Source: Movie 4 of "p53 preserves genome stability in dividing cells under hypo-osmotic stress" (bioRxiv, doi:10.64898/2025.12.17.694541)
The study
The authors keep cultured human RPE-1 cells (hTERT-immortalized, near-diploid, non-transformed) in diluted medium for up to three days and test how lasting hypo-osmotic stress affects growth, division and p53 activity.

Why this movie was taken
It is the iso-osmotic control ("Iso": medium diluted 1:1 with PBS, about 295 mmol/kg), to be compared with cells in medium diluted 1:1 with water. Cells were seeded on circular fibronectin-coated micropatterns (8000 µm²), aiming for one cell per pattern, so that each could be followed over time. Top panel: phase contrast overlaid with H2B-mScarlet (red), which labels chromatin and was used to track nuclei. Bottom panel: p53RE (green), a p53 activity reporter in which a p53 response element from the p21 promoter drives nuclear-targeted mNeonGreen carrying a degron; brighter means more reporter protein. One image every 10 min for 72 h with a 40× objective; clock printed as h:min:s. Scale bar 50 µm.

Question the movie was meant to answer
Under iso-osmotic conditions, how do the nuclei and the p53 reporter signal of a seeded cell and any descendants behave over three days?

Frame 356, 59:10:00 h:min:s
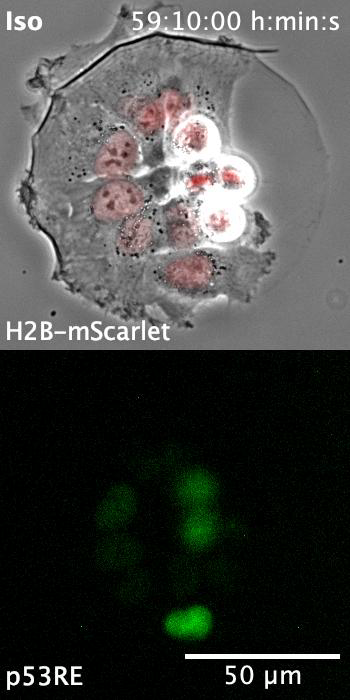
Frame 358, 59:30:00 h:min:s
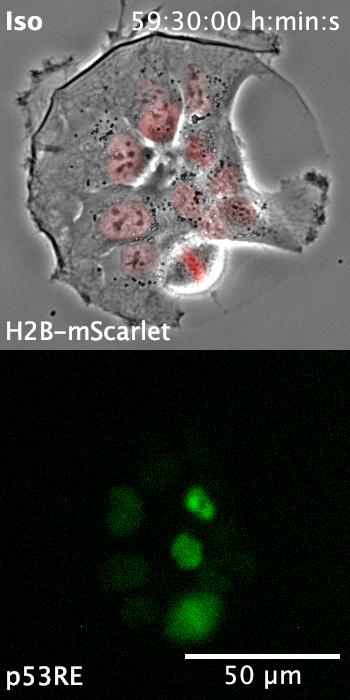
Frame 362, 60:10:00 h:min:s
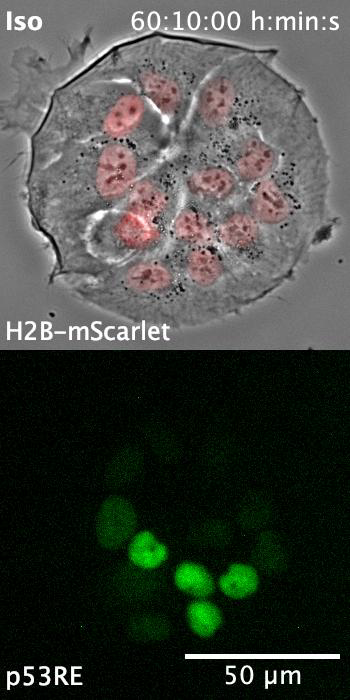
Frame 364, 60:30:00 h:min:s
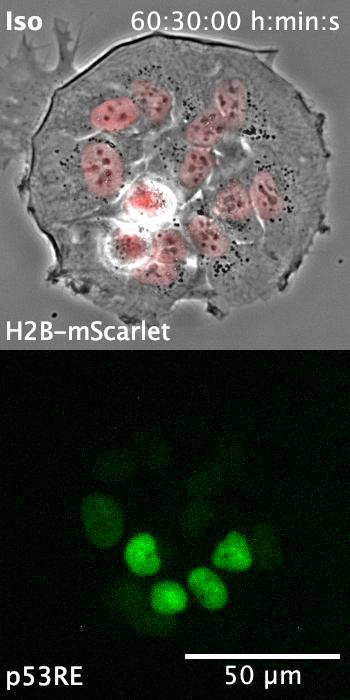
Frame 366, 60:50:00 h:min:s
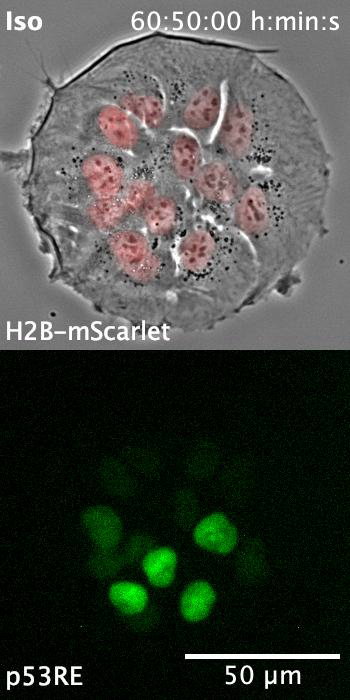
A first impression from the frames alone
Two cells raise p53 reporter strongly before mitosis and still divide promptly. Seen: at 55:30 two nuclei are only modestly brighter in p53RE; by 57:30 they stand far above their siblings. Both then disperse the reporter, form metaphase plates and give four bright daughters by about 60 h, with metaphase and cleavage at a normal pace. Known: p53-driven p21 can hold cells in G2, and in other RPE-1 cultures damage arising in S phase raises p21 in the mother's G2 and is passed to daughters. Inference: p53 output rose after commitment to mitosis, or p21 stayed below an arresting level, so the consequence may fall on the daughters' G1. Because all eight cells share the medium and island, a purely shared cause is unlikely.

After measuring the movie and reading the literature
Two sister cells raise p53 reporter, still divide
In one control colony, 2 of 8 cells, which turned out to be sisters, raised a p53 activity reporter to about nine times their cousins' level in roughly five hours, yet both divided normally and left four bright daughters; the cause was not tested.

What cannot be said comes first. This movie has no marker of cell-cycle stage, p21 protein or DNA damage, and ends before the daughters' fate is known. The cause of the event, and any effect on the daughters, is untested.

What is seen is clear. p53 restrains division largely through p21, so strong p53 output shortly before mitosis might be expected to delay it. In one iso-osmotic control colony, 2 of 8 cells raised the reporter from cousin level at about 53 h to 10.3 and 8.5 times the dim cousins by 58.6 h. Comparison with cousins in the same frame removes the gain drift. Nuclear size, H2B bleed-through and saturation do not account for it. Both cells took about 20 min from envelope loss to anaphase, as a dim cousin did, and the signal passed to four bright daughters.

Tracing back shows the two are sisters, born at about 45:40, with cycles of about 13.3 and 13.8 h. The first reader's 'a purely shared cause is unlikely' holds for the medium, but leaves open a cause the sisters inherited. I looked for support and found little. Two random cells would be sisters one time in seven. The near-perfect agreement of their traces falls to r = 0.55 once the common trend is removed. The other three sister pairs are not consistently alike, and a later nucleus brightens with no matching partner. One pair supports a guess, not a rule.

The reporter is p53-responsive, though p53-/- cells keep basal signal. That p21 stayed below an arresting level, or that commitment came first, are both possible. None of the four daughters divides by 72 h, but neither does any other daughter.

The paper does not report the event. It shows this island around the first division only, and draws the same first-division Iso averages in Figs 5, 6 and 7. Its flow data show higher Iso than Medium reporter at 72 h, and Iso cultures cycle less than Medium, so 'control' is not 'unstressed'. The paper's small-nucleus mechanism does not fit these cells.

RPE-1 cells are known to raise p53-driven p21 in G2, divide with normal mitotic timing and hand it to daughters (PMC5364389). This is a vivid further case. What remains beyond the papers I read is two sisters rising together late in their own cycle, once. No other p53RE movie can test it properly; one drug-treated founder also divides after a rise. Counting reporter level at mitosis over many control lineages would decide.

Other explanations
1. p53-independent or noisy reporter expression in one sister pair: 20%. For: basal signal in p53-/-. Against: other same-age cousins stay dim. Not excluded.
2. Light- or culture-induced damage late in the movie (could be the trigger of the main account): 12%. For: late onset, a fifth nucleus rises after about 68 h. Against: six cousins under the same light stay dim.
3. Diluted medium or nutrient decline: 5%. Iso is medium diluted with PBS, and Iso cultures have fewer EdU+ and S/G2 cells than Medium (Fig. 2), so this is not an unstressed state. Against: shared by all eight.
4. Crowding or position: 4%. Cells move round the island; neighbours stay dim.
5. Prolonged mother mitosis: below 3%. Open mitosis about 20 min, onset 8 h after birth.
6. Paper's small-nucleus concentration effect: below 2%; area unchanged.
7. Imaging artefact: below 2% for the ordering; fold size less certain.

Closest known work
Nearest: PMC5364389 (relevant passages opened). hTERT-RPE1, live p21-GFP, no added stress: p53-dependent p21 rises in mother G2 and daughter G1; mother-daughter R=0.75; G1 sisters R=0.81; no p21 loss in mitosis, no effect on mitotic timing; low levels do not delay G1. Same: cell line, rise before mitosis, normal mitosis, inheritance. Differs: p21 protein rather than a reporter; G2 levels lower and less variable, and correlated with G2 length (R=0.51), whereas A and B had short cycles. Left as new: one sister pair rising 8-10x together late in their own cycle. 
PMC10359942 (opened): p21 builds in mother G2/M under glucose withdrawal and the mother still divides; imposed trigger, but relevant because Iso is diluted medium. 
PMC3218058 (opened): model of spontaneous p53 pulses, reporting Loewer et al. (not opened) that most do not induce p21. 
PMC12316910 (abstract only): G2 damage leads to mitotic bypass, the opposite outcome.

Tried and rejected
Absolute intensity: rejected, gain drifts. Bleed-through, saturation, shrinkage: rejected. Lock-step as evidence: weakened by detrending, r 0.99 to 0.55. General sister likeness: not found; pair 1/5 was about 2x cousins early, then split to 2.2 and 0.7. Reporter level as predictor of delay: no simple relation; the two brightest divide promptly, the 2x cell divides last (about 18 h), a dim one never. Daughter arrest: too short to judge. My earlier 'further nuclei brighten after 69 h' is corrected to one clear non-quartet nucleus.

